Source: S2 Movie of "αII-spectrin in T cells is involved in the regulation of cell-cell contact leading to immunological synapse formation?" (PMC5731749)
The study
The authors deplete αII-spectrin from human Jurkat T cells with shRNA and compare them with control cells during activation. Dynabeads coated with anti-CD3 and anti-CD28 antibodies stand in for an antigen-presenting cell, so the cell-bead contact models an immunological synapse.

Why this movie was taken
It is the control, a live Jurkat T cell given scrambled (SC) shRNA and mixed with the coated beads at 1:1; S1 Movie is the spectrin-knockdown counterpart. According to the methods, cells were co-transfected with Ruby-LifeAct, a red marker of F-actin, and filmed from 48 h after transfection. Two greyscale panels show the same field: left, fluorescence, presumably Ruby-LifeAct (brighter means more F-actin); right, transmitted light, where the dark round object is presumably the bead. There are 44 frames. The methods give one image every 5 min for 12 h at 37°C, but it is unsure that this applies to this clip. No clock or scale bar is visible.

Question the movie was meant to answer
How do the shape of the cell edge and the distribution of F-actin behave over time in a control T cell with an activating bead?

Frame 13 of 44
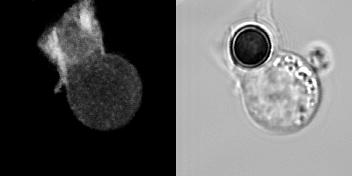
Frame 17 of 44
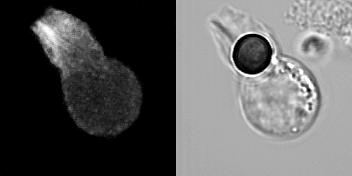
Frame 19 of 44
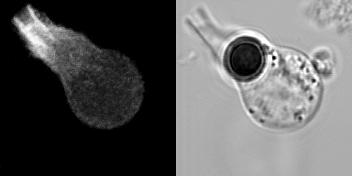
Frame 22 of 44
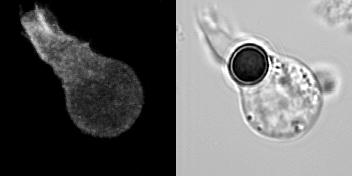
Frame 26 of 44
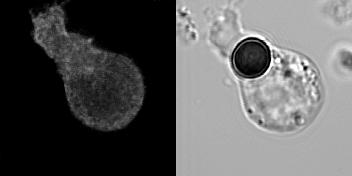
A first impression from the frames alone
Activating bead is overshot by a long, apparently hollow actin trunk. Seen: the flanking sheets join into a sleeve that passes the bead and lengthens to about 1.5 bead diameters beyond it. Two lengthwise LifeAct ribs match two lines in transmitted light with clearer space between them. Known: activation is expected to give a cup or flat lamella ending at the bead, so a long empty projection beyond it is unusual. Inference: this could be a rolled sheet or open tube, a cup whose rim kept assembling after passing the bead, or spreading on the substrate. The peak in LifeAct lies beyond the bead, not at the contact.

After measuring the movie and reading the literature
T cell's actin sheet grows past its bead
In the one control T cell filmed, actin-rich membrane beside an activating bead grew past it into a flap more than one bead diameter long and then shrank back; whether the flap was hollow, or simply spread on the chamber floor, cannot be told from this movie.

What could not be tested comes first: there is no depth information, no bead-free or uncoated-bead cell, and only one control cell. Shape, floor attachment and dependence on the bead remain open.

T cells that meet an antibody-coated bead normally send actin-rich membrane over it. In this one of one control Jurkat cell, membrane goes past the bead. In frames 7-15 bright sheets flank the bead and come together on its far side. From frame 16 they form one projection, reaching 1.2-1.4 bead diameters beyond the rim in frames 20-25, or up to 1.7 by a farthest-pixel measure. The image border cuts it in frames 23-26. At frame 19 about 43% of LifeAct lies beyond the bead, against 2% early, and the brightest part is there, not at the bead's base. Both channels show it, without saturation or duplicated frames to explain it.

'Hollow' outruns the data. Two lengthwise ribs are real in frames 18-23. They match dark transmitted-light lines far above chance in frames 17 and 20-23, but not in 18 and 19, the latter below chance unless shifted 4 px. The ribs are 14-19 px apart inside a band 35-42 px wide; a modelled full-width tube would place its walls further apart. A thin sheet would also look clear between ribs. Later the ribs vanish and a ragged flap remains.

I favour an overgrown, folded lamella (0.5). A lamella on the chamber floor (0.25) is a serious rival: in frames 7-12 this cell also held one out sideways from the bead, and that evidence counts against bead-guided growth. Afterwards nearly all protruding actin lies along the bead axis. An open sleeve gets 0.17.

The projection shortens while bead-to-cell distance falls from 54 to 34 px, but the approach begins while it is still growing, and may be a change of view. Neither cause nor engulfment is shown.

In the only other movie, one spectrin-depleted cell, actin passes the bead in 0 of 31 frames; the same measure finds it in 44 of 44 here. One cell each says nothing general about spectrin.

The paper calls this lamellipodia formation and, in the passages read, does not mention overshoot. S2 Fig shows one control HuT 78 cell with an actin fringe beyond a bead. T cells on anti-CD3 beads are already known to grow tube-like actin protrusions, retract and engulf (PMC3091878), with the bead carried on the protrusion. What is left as new is passing the bead, once.

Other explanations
1) Lamella spreading on the chamber floor, lying under or beside the bead: 0.25. For: sideways lamella in frames 7-12; chamber is a plated slide; bead overlies actin in projection. Against: from frame 16 sideways actin falls to 0-13 px and nearly all actin outside the body lies within 60 degrees of the bead direction; it keeps 2-12 degrees from the bead-body axis in frames 17-23. Bead direction is not proof of bead dependence. 2) Truly open sleeve, the cup rim continuing past the bead: 0.17. For: two ribs matching transmitted-light lines above chance in 5 of 7 frames. Against: mismatch in frames 18-19; ribs well inside the band edges; clear space between ribs is also what a thin sheet would give. 3) Migratory or uropod protrusion unrelated to the bead: 0.06; recentred crop prevents a migration test. 4) Optical artefact: under 0.02; seen in both channels.

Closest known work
Nearest: PMC3091878 (opened; text only, movies not seen): CD4+ T cells on anti-CD3 beads grow an actin-driven, mainly 'tube-like' protrusion (shorter 'cup-like' with added anti-CD18), retract, pull, and usually engulf the bead; also seen in suspension and with LifeAct. Same: anti-CD3 bead, growth then retraction. Differs: there protrusion length is the bead's displacement, so the bead rides on it. Left as new: the projection passing the bead by over one diameter, in one cell. PMC3890291 (opened): F-actin lamellipodial protrusion at Jurkat-B cell contact, prolonged on cofilin depletion; no overshoot in passages read. PMC3022777 (opened): Dictyostelium cups advance and retract along budded yeast, staying on the particle. PMC4729869 (opened): review, lamellipodium-like structure over the APC. PMC8585483, PMC2991294: opened, no overgrowth in passages read. PMC13142426: opened, search words did not match. PMC3029235: not opened, abstract only.

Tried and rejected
Saturation or duplicate-frame artefact: rejected. First principal-axis fit took the short axis in several frames (near 80-90 degrees); replaced by the near-to-far centroid line. Transmitted-light level as a test of hollowness: uninformative. 'Ribs match transmitted-light lines throughout': rejected, fails in frames 18-19. 'Retraction draws the bead in': rejected as shown, since the bead already approaches while the trunk grows (53 px in frames 11-15, 45 px in 19-21). Earlier claim that actin is not seen sideways from the bead: withdrawn (frames 7-12).

